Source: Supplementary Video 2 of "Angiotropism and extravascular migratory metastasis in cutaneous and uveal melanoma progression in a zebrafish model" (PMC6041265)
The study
The authors study how human cutaneous and uveal melanoma cells behave around blood vessels, using 3D co-cultures with endothelial tubules in a dish and xenografts in zebrafish embryos.

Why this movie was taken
It is the co-culture test of one uveal melanoma line, OMM 2.3, established from a patient's liver metastasis. Human umbilical vein endothelial cells (HUVEC; 40,000 per well) were left overnight on a basement membrane extract gel to form tubular structures, then 10,000 OMM 2.3 cells were plated on top. The melanoma cells carry GFP (green), introduced with a lentivirus; the endothelial cells have no fluorescent label and appear grey in transmitted light. Single panel, IncuCyte S3 live-cell imager, 20x dry objective, one image every 15 min, described as a 24-hour video. The paper says filming starts about 2 h after the melanoma cells are plated. No clock or scale bar is visible in the first and last frames.

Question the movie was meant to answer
Where are the uveal melanoma cells relative to the endothelial tubules over time, and do their position or shape change?

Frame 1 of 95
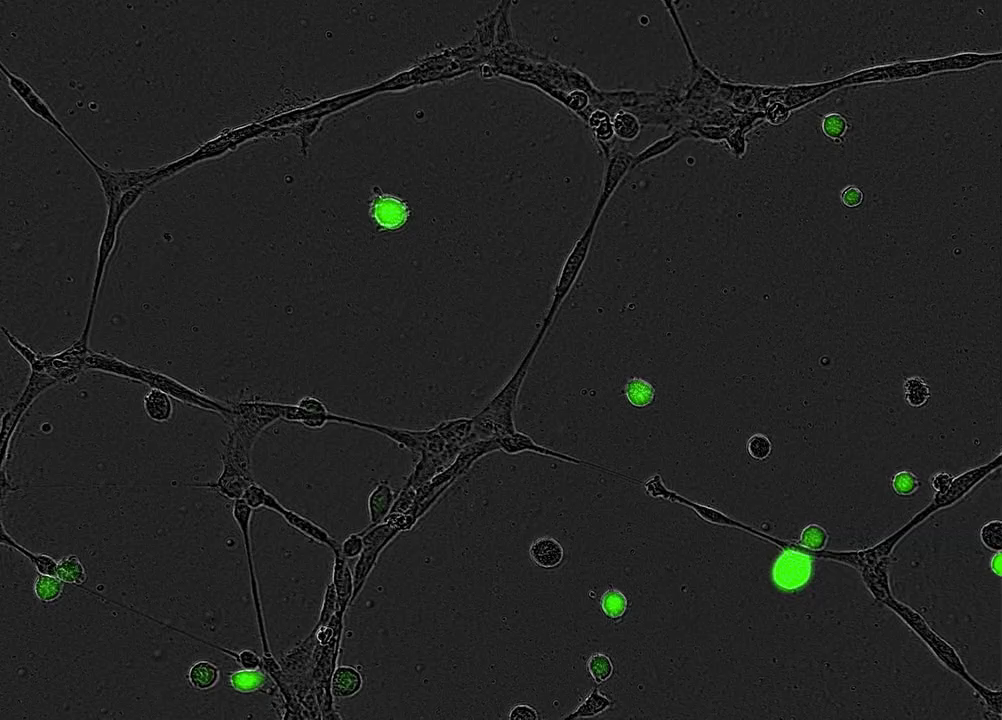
Endothelial cells have already assembled overnight into a network of cords, several cells thick at the junctions and stretched to single spindle-shaped cells along the thinner spans. In such cultures, HUVECs grip laminin and collagen IV in the basement membrane gel through integrins, pull on it and on each other, and hold together by cell-cell junctions. The network therefore stays under tension and normally keeps remodelling. Here one span tapers to a fine thread that barely reaches the blunt, ruffled end of the facing cord, so that link is probably either forming or failing. Whether any cord has a lumen cannot be judged, and there is no blood flow.

The OMM 2.3 melanoma cells, plated about 2 h earlier, have settled but not spread: the GFP-positive cells are almost all round, with at most short surface projections. Some rest on bare gel in the meshes, while others already touch cords, including two on opposite sides of the same thin span. That contact could be chance landing or early adhesion. GFP level varies widely between cells, probably reflecting uneven lentiviral expression, so the unlabelled round cells may be dim melanoma cells or unincorporated HUVECs. The test is whether the melanoma cells now move to the endothelium, and whether they stay round or spread along it.

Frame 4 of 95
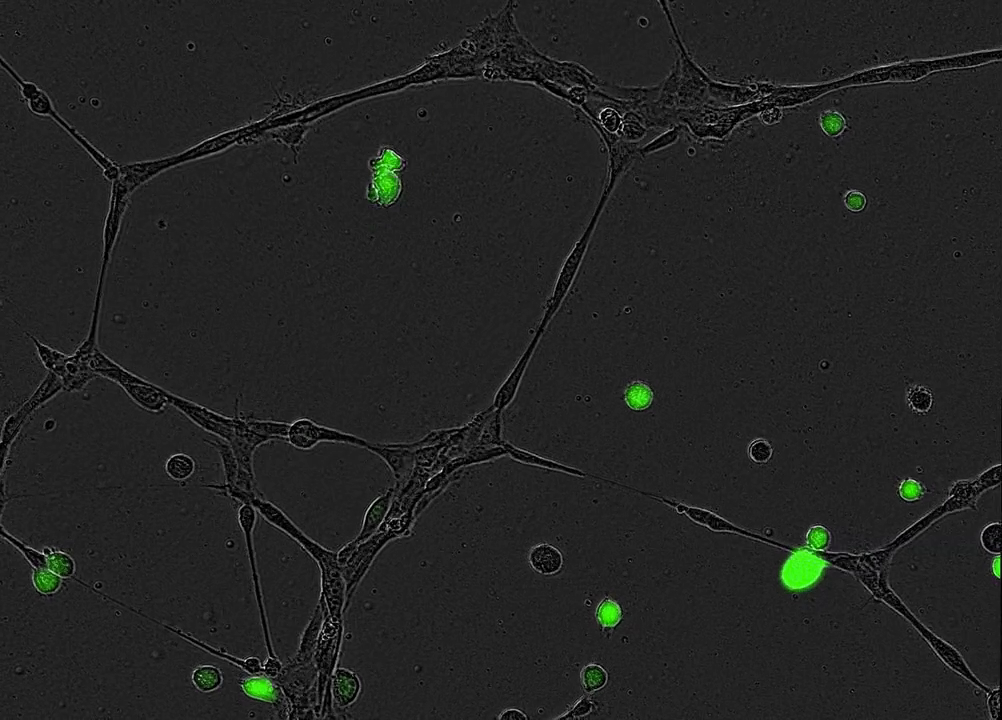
The endothelial network tightens while most OMM 2.3 cells remain round. HUVEC webs narrow into compact nodes, probably through actomyosin contraction. The uncertain link has held: the blunt cord end has become a taper, drawn back slightly along a continuous thread that now seems to bear tension.

Two unlabelled round cells have joined cords, one flattening within 15 min, which fits late-incorporating HUVECs. A weakly GFP-positive cell has elongated alongside a cord, an early hint that contact can permit spreading, though it was already oval. GFP-positive cells on the thin spans, by contrast, stay round, so contact alone is not yet enough.

The bright melanoma cell alone in the large mesh throws out large lobes, then draws up into an unequal two-lobed body. It could be dividing with blebbing, moving by blebs or starting apoptosis; retained GFP argues against membrane rupture. Its slight displacement toward the nearest cord does not establish attraction.

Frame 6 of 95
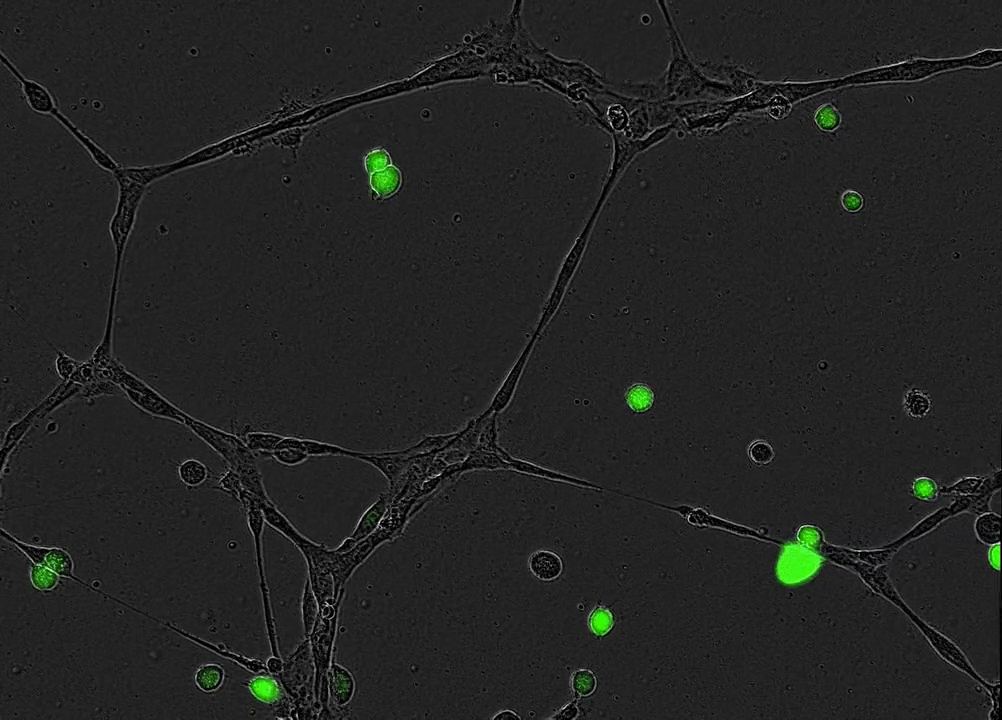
The isolated OMM 2.3 cell in the large mesh now looks most like a dividing cell: over 30 minutes its lobes retract and a sharp boundary separates two smooth, rounded, GFP-positive bodies. Blebs at the poles commonly relieve cortical pressure during cytokinesis and then subside, so this outcome weakens the apoptosis reading. The bodies are unequal in size, however, and mitosis itself was not visible.

Beside the right-hand branch, endothelial cells extend a process toward a round melanoma cell, which shifts steadily closer to it. An unlabelled round cell likewise approaches a HUVEC junction bearing protrusions. Since neither moving cell has spread, endothelial traction, through the gel or fine attachments, may be reeling them in, though melanoma motility is not excluded. Another isolated cell scarcely moves, so attraction is not general.

HUVEC remodelling continues: a round cell on a cord flattens into it, and the taper lengthens along the surviving thread. The first melanoma cells on endothelium begin to yield from the sphere: a dim one beside the lower cord flattens into a half-dome against it, and the brightest one flares where it meets the thin span, while its neighbour stays round.

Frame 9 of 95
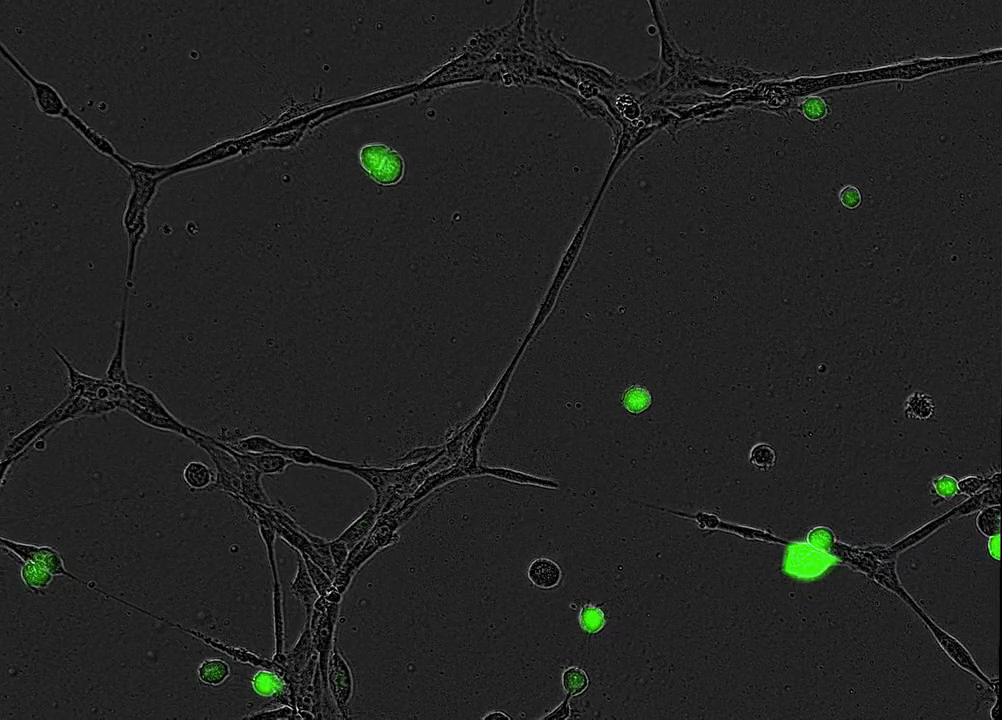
The endothelial network is losing a link as tension outruns adhesion: the thread that still held at the last note thins, then parts. The stump on the central cord recoils, and the opposite side draws back more slowly, carrying its attached melanoma cells along. The left-hand vertical span is also thinning to a thread, probably as actomyosin pulls HUVECs toward their nodes.

One captured melanoma cell now clearly spreads on the endothelium: the dim cell beside the lower cord goes from a half-dome to a spindle lying along the cord within 45 minutes, and its GFP weakens, probably as its cytoplasm thins. On the thin span the brightest cell is angular, with a point along the cord, possibly early spreading or deformation by the cord, while its neighbour stays round.

The melanoma cell by the right-hand branch now abuts the endothelial process, which has shortened as the gap closed. That supports reeling-in over independent migration. A second melanoma cell closes onto the upper cord, yet others on open gel hardly move.

The paired bodies in the large mesh press into one oval with a faint seam. Daughters adhering after division would do this, but furrow regression is possible, so completed division is unproven.

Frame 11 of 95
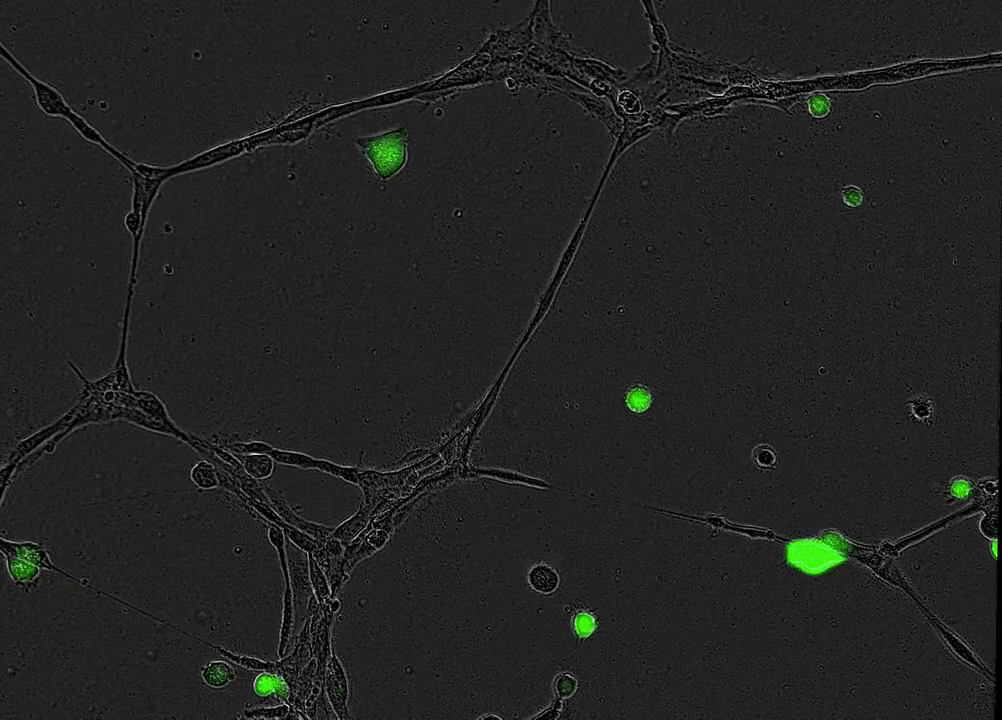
OMM 2.3 cells now spread both on and off the endothelium. On the thin span, the brightest melanoma cell, which was angular at the last note, lengthens into a broad spindle along the cord. Its dimmer neighbour sinks from a sphere to a low dome. Spreading in both favours active adhesion over passive deformation, probably through integrins, though their ligand could be cord-associated matrix or the HUVECs themselves. The dim cell beside the lower cord flattens further until its GFP is barely detectable within the cord's outline, so some melanoma cells spread on cords could pass for HUVECs.

The large-mesh cell changes my reading: its seam disappears, leaving one rounded body, which then spreads into a polygon with thin edges and pointed corners. Completed division, favoured in note 6, now looks unlikely; the two lobes were probably one blebbing cell, or a furrow that regressed. Because it spreads on bare gel, endothelial contact is not required. Other gel-bound cells stay mostly round, some with fine projections.

The severed HUVEC link stays open as its right tip retracts, whereas the left vertical span holds and thickens, so thinning does not always end in rupture.

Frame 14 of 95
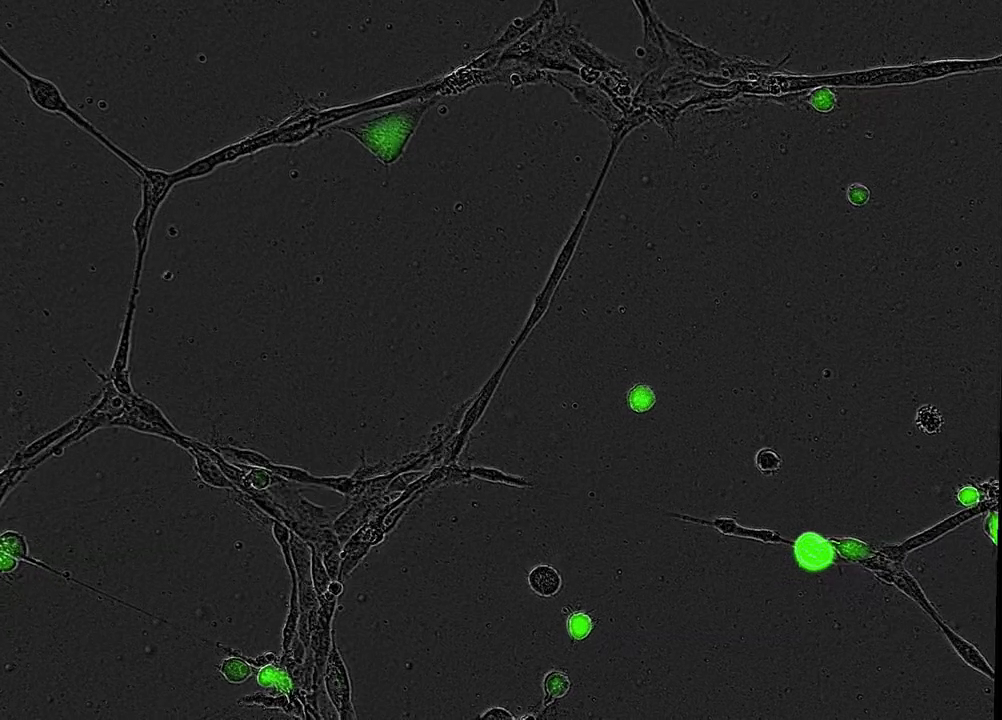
The isolated OMM 2.3 cell in the large mesh now reaches the endothelium by active protrusion. Its two cord-facing corners lengthen into tapered processes that appear to touch the upper cord, while its rear draws in and its body shifts slightly that way. This polarised triangular shape favours its own actin-driven spreading and traction over passive reeling-in. Whether the cell sensed HUVEC signals, or stiffer or strained matrix near the cord, cannot be told. Rounder cells on open gel still barely move.

On the thin span the two melanoma cells diverge. The dim one elongates into a spindle within the cord's outline, whereas the brightest rounds up within 15 min and stays round, so the spreading in note 11 was reversible for that cell; mitotic rounding or weakened adhesion are both possible.

A round cell in the lower-left cord now shows weak GFP, supporting dim melanoma cells among those that seemed unlabelled. Neighbouring unlabelled round cells flatten into cords, the small mesh beside them narrows, and both severed HUVEC tips keep retracting.

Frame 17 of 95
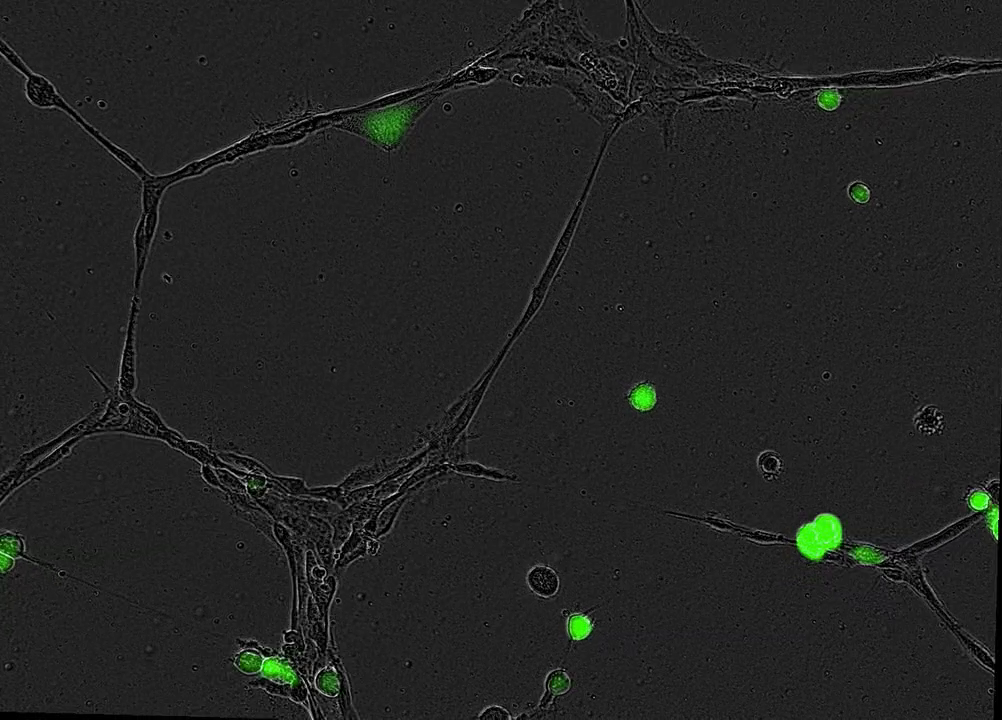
The brightest OMM 2.3 cell on the thin span now looks as if it is dividing. After the rounding seen in note 14, it becomes multilobed within 15 min, then resolves into two similar-sized GFP-positive bodies with a cleft between them. Mitotic rounding followed by cortical blebbing and cytokinesis would explain that order and favours mitosis over weakened adhesion. The large-mesh cell also formed two lobes and then reunited, so division here stays provisional. The dim neighbour remains a spindle along the cord.

The large-mesh melanoma cell pulls itself against the upper cord: its free corner retracts while its cord-side processes lengthen along the endothelium, consistent with adhesion at the front and contraction behind. In the lower cord, the dim melanoma cell that had flattened into a spindle regains visible GFP and, within 15 min, becomes a sphere at the same spot. Its GFP had therefore been diluted rather than lost, and its spreading on endothelium was reversible; mitotic rounding or weakened adhesion could each explain this. Beside that cord, two melanoma cells are drawn together.

HUVECs nearly close the small lower-left mesh, while melanoma cells on open gel barely move.

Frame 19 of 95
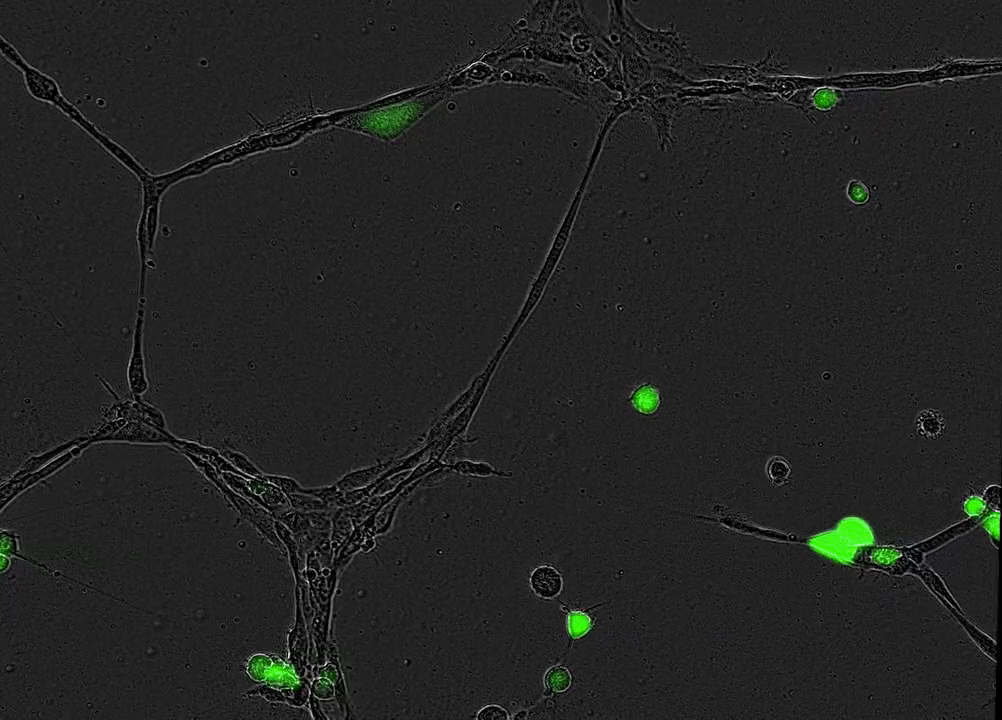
The two bright OMM 2.3 bodies on the thin span now behave independently, which strengthens the division reading: the lower one spreads within 15 min into a wedge pointing along the cord toward its free tip, while the upper one stays round on top of it. Daughters often respread at different times, and here only the lower one clearly has the cord to grip. Unlike the large-mesh cell, this pair has not reunited, though a boundary through such bright GFP is hard to judge.

The severed HUVEC cord keeps shortening toward its branch point and carries these melanoma cells with it, so their displacement is not evidence of migration. The dim spindle beside them becomes shorter and more compact.

The GFP-positive cell that rounded up in the lower cord now appears as two smaller bodies, so it may have been entering mitosis. The large-mesh melanoma cell flattens further against the upper cord. On the left vertical span, HUVEC bodies bunch toward its ends, leaving a thinner, still continuous thread between them.

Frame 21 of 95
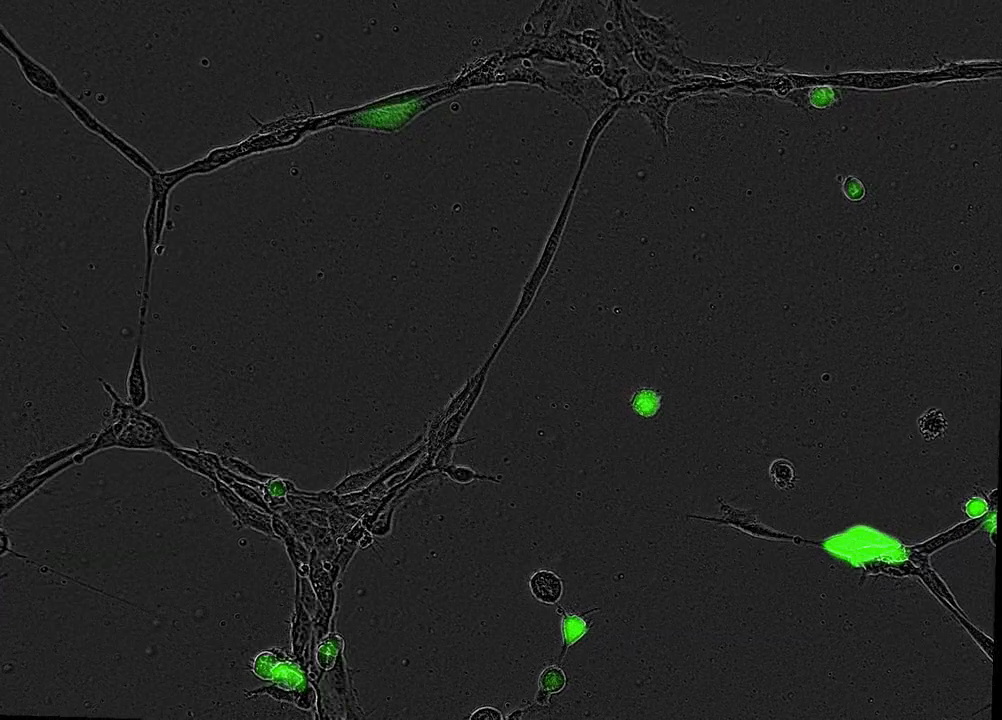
Both bright OMM 2.3 bodies on the thin span have now spread. The upper one, still a sphere at the last note, settles over 30 minutes, and together they form a lens-shaped mass along the cord. A faint internal line suggests they remain two overlapping cells, so division still fits, with the daughters regaining adhesion one after the other. Their mass moves toward the branch point and covers much of the dim spindle, which makes their borders hard to separate.

The severed HUVEC cord no longer simply shortens: its free tip holds its ground with a small ruffled protrusion while the segment behind it lengthens, probably because the tip has re-gripped the matrix.

In the lower-left cord, a dim GFP-positive cell rounds up and brightens, probably as its cytoplasm thickens; this could be mitotic rounding or loosened adhesion. The other cell, reported as two bodies in note 19, now looks like one oval, so its division is doubtful. The large-mesh melanoma cell keeps flattening along the upper cord.

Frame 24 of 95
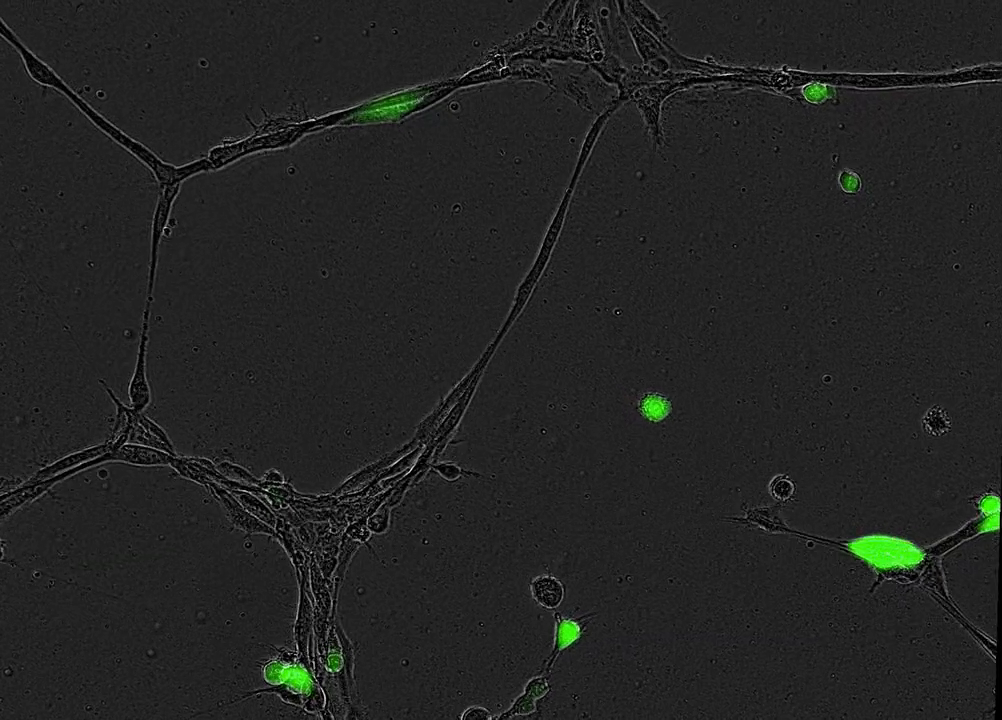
The large-mesh OMM 2.3 cell has now gone from leaning on the endothelium to lying along it: over 45 minutes its free corner draws in and its triangular body narrows into a spindle almost within the upper cord's outline. That completes a run of spreading, contact and alignment by one cell, probably through adhesion plus contact guidance by the cord's axis or strained matrix. Whether it lies on, beneath or between HUVECs cannot be resolved.

The bright mass on the severed cord likewise smooths into a spindle. It is still carried toward the branch point, and the HUVEC tip that note 21 thought had re-gripped now slips back too, so any hold was temporary.

The dim cell that rounded up in the lower-left cord loses most of its GFP signal, beginning within 15 min. Re-flattening, leaving focus or membrane leakage could explain this; no division is visible. Near the lower edge, a dim melanoma cell elongates along a strand, and a brighter one on the gel nearby is no longer round: it draws into a wedge and thickens a process toward that strand. Those farther out on open gel stay round and barely move.

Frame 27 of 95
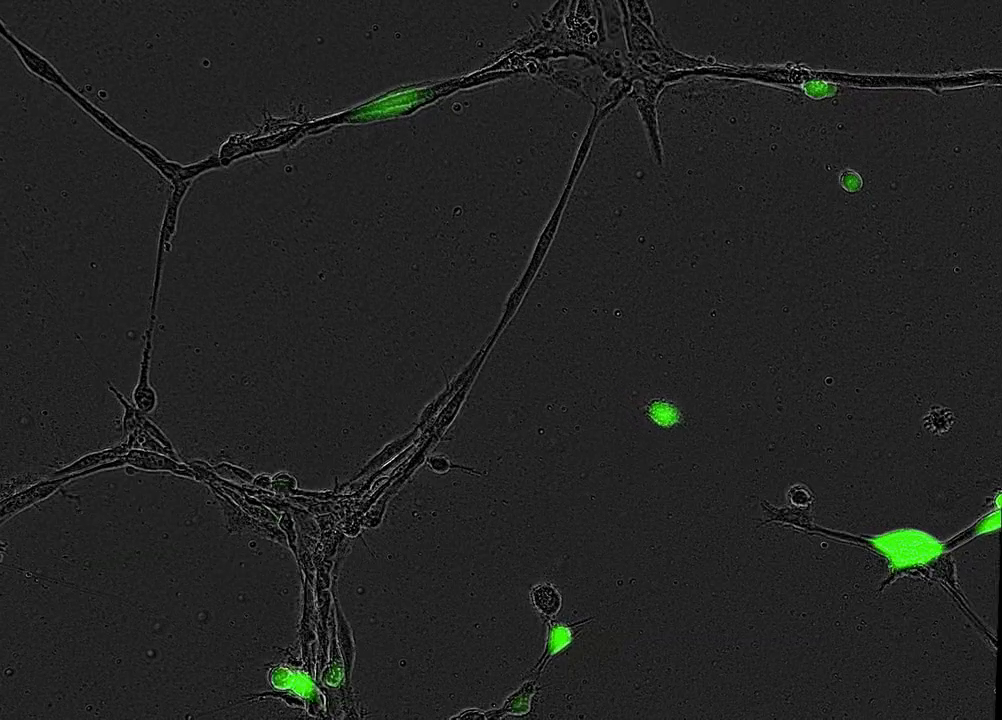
Endothelial recoil still moves OMM 2.3 cells more than their own migration does. The free tip of the severed HUVEC cord retracts steadily, and the bright melanoma mass is carried to the branch point, where its smooth spindle shortens into a thicker, many-cornered shape. It is probably gripping several strands there, or being squeezed as the cord shortens. A particle beside the cord moves the same way while more distant ones hardly shift, suggesting that the HUVECs are dragging the local gel too. An unlabelled round cell now sits on the ruffled tip, as the two converge.

By contrast, the round melanoma cell held against the upper right cord flattens and lengthens along it, a second case of contact followed by spreading. The former large-mesh cell keeps its aligned spindle, so that state is stable so far. One cell on open gel becomes slightly oval and creeps toward the severed cord, through weak motility or gel traction; another stays round and in place.

At the upper junction, HUVECs extend a tapered, sprout-like process into the mesh.

